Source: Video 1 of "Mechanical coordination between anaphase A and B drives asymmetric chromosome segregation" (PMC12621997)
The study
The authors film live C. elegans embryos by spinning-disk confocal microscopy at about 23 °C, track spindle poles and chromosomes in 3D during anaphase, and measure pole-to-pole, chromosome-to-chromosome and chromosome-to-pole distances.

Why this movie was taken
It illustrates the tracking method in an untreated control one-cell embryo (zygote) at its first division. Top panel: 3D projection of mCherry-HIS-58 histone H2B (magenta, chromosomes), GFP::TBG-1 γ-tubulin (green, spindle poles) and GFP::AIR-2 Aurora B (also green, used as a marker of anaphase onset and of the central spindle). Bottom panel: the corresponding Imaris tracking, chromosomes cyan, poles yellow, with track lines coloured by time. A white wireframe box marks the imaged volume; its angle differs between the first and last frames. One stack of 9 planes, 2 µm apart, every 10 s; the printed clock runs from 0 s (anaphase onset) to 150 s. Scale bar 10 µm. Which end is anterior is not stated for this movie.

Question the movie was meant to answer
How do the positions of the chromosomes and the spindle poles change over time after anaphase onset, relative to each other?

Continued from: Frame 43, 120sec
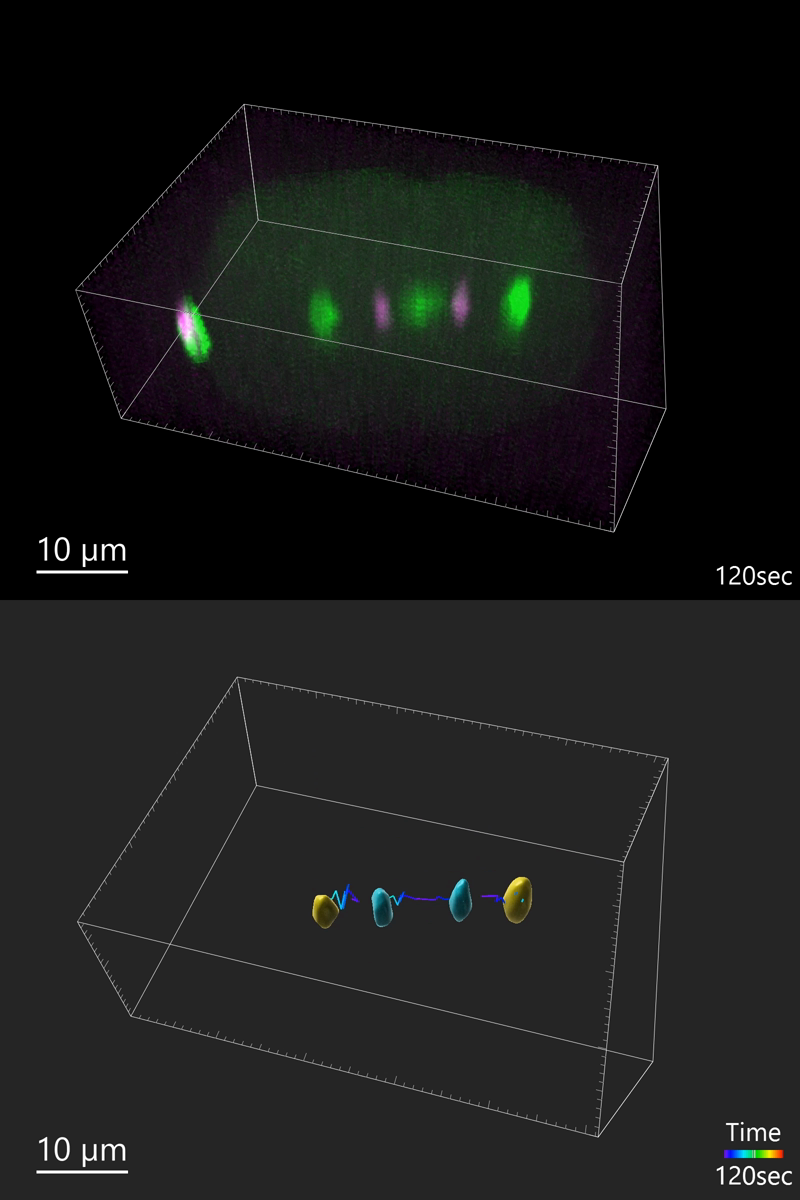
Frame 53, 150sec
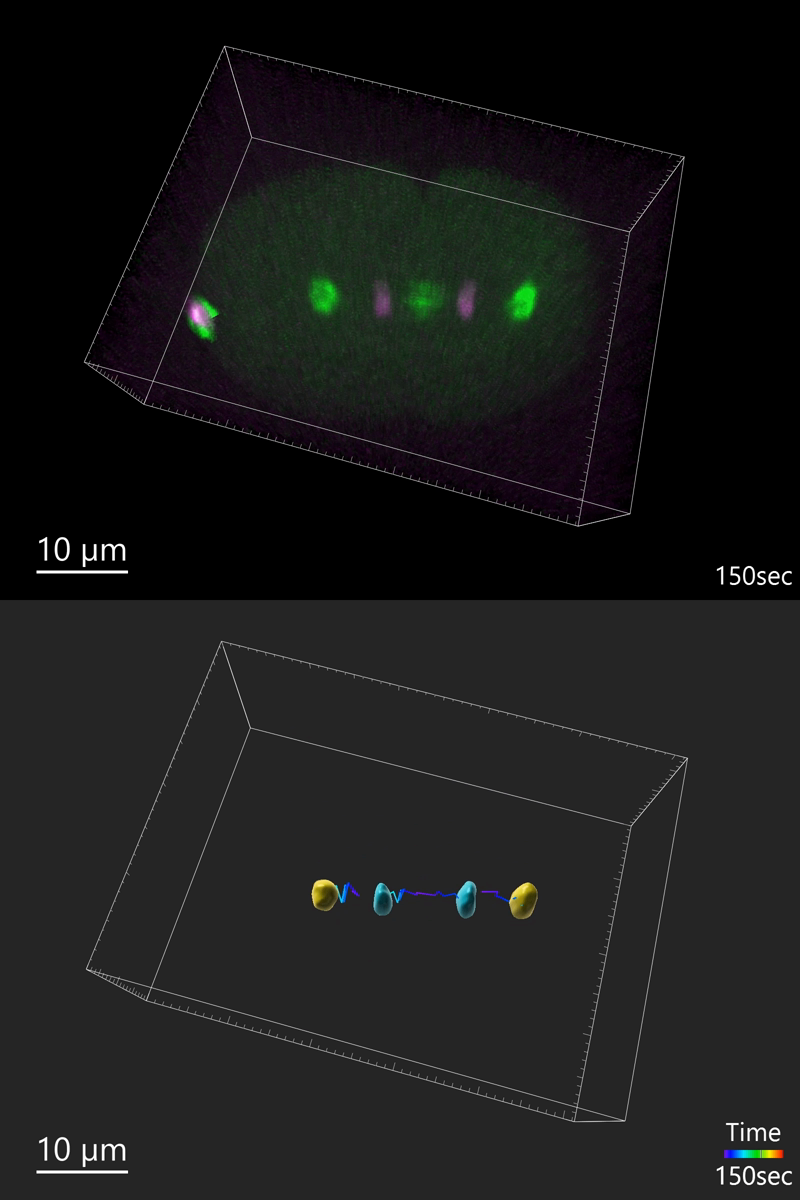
The zygote is now in early cytokinesis, while spindle elongation reaches or nears a plateau. The indentation beside the midzone deepens into a distinct notch by 130 to 140 s, confirming a furrow. It is clearer on one side, as known for zygotes whose contractile ring ingresses on one side first (PMC12013513), though viewing angle may contribute.

The poles reach about 22.5 µm apart and the sister sets just over 9 µm, with little measurable gain after 130 to 140 s. No large new swing appears, so cortical pulling has probably weakened or become more balanced, while midzone links and drag may resist further extension. AIR-2 is now a compact patch about 3 µm long, well separated from both sets, with only a faint signal left on the chromatids.

Each chromatid set stays roughly 6.5 µm from its pole. Since onset, pole separation therefore accounts for more than four-fifths of chromatid separation, with the small chromatid-to-pole shortening mostly early. Control tracks alone cannot distinguish cortical pulling from midzone pushing.

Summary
This zygote separates its sister chromatids mainly by elongating the spindle. At 0 s, histone and AIR-2 overlap in one plate midway between poles about 15 µm apart. By 20 s the sisters lie nearly 4 µm apart and weak AIR-2 signal bridges the gap, though AIR-2 is still brightest on the chromatids. By 40 s the poles are about 18.5 µm apart and the sister sets about 6 µm apart; lengthening then slows. At 150 s the separations are about 22.5 and just over 9 µm. Around 30 to 40 s, strongly at 70 to 80 s, and again by 100 s, the spindle tilts as a connected body, with the largest swings at the probable posterior pole, as expected from alternating pulls by cortical dynein known from other work. AIR-2 gathers mid-gap from 60 s and becomes a compact patch clear of the chromatids by 120 s, probably on midzone microtubules. A shallow indentation beside it at 120 s becomes a furrow by 130 to 140 s, so cytokinesis begins as elongation nears its plateau. The likely sources of force are cortical dynein and midzone pushing, but neither was labelled or perturbed here.

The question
Poles and chromatids move outward together, fast until about 40 s and then more slowly. From 0 to 150 s, the poles gain about 8 µm and the sister sets just over 9 µm, so pole separation accounts for more than four-fifths of segregation. The chromatid-to-pole distance falls from just over 7 to about 6.5 µm by 20 to 40 s, then stays nearly constant. Part of that early drop may come from splitting one plate into two tracked centroids. The movie clearly shows dominant anaphase B, but only partly resolves small anaphase A, because the view turns and this is one embryo. The apparent pauses at 40 to 50 and 80 to 90 s are too still to trust and may be repeated volumes. The movie does not identify the force; in other work, cortical pulling elongates this spindle, while chromosome segregation is thought to depend mainly on processes inside it (PMC10634869).

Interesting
First, the half-spindles take turns. The probable posterior pole moves nearly 4 µm outward by 40 s and about 1 µm afterwards; the other pole barely moves until 40 to 50 s, then gains about 3 µm. A second control zygote from the same study shows the same order. Posterior cortical pulling may dominate first, or the posterior pole may reach a balance point sooner. Confidence is moderate to high for the order, low for the cause. Test: 3D tracks in cell coordinates across many embryos, with and without GPR-1/2.

Second, the AIR-2 zone shortens while the chromatid gap grows: it spans the whole gap at 40 s, is 4 to 5 µm long at 80 to 100 s and about 3 µm at 120 to 150 s. The second control narrows similarly. Antiparallel overlap length is reported to stay constant through anaphase (PMC10634869), so AIR-2 may be leaving the flanks rather than tracking shrinking overlaps. Confidence is moderate; diffuse edges limit it. Test: co-image SPD-1/PRC1 and photobleach marks on midzone microtubules.

Third, the γ-tubulin body at the probable anterior pole dims from about 110 s, while the other stays bright longer; neither is larger at 150 s than at 20 s, when the viewing tilt is comparable. γ-tubulin is reported to peak about 75 to 100 s after anaphase onset and then leave centrosomes (PMC7147112), so disassembly may be starting. Confidence is low, since bleaching, depth and the reversed viewing side could contribute. Test: finer z-sampling with SPD-5 labelled, with and without GPR-1/2.

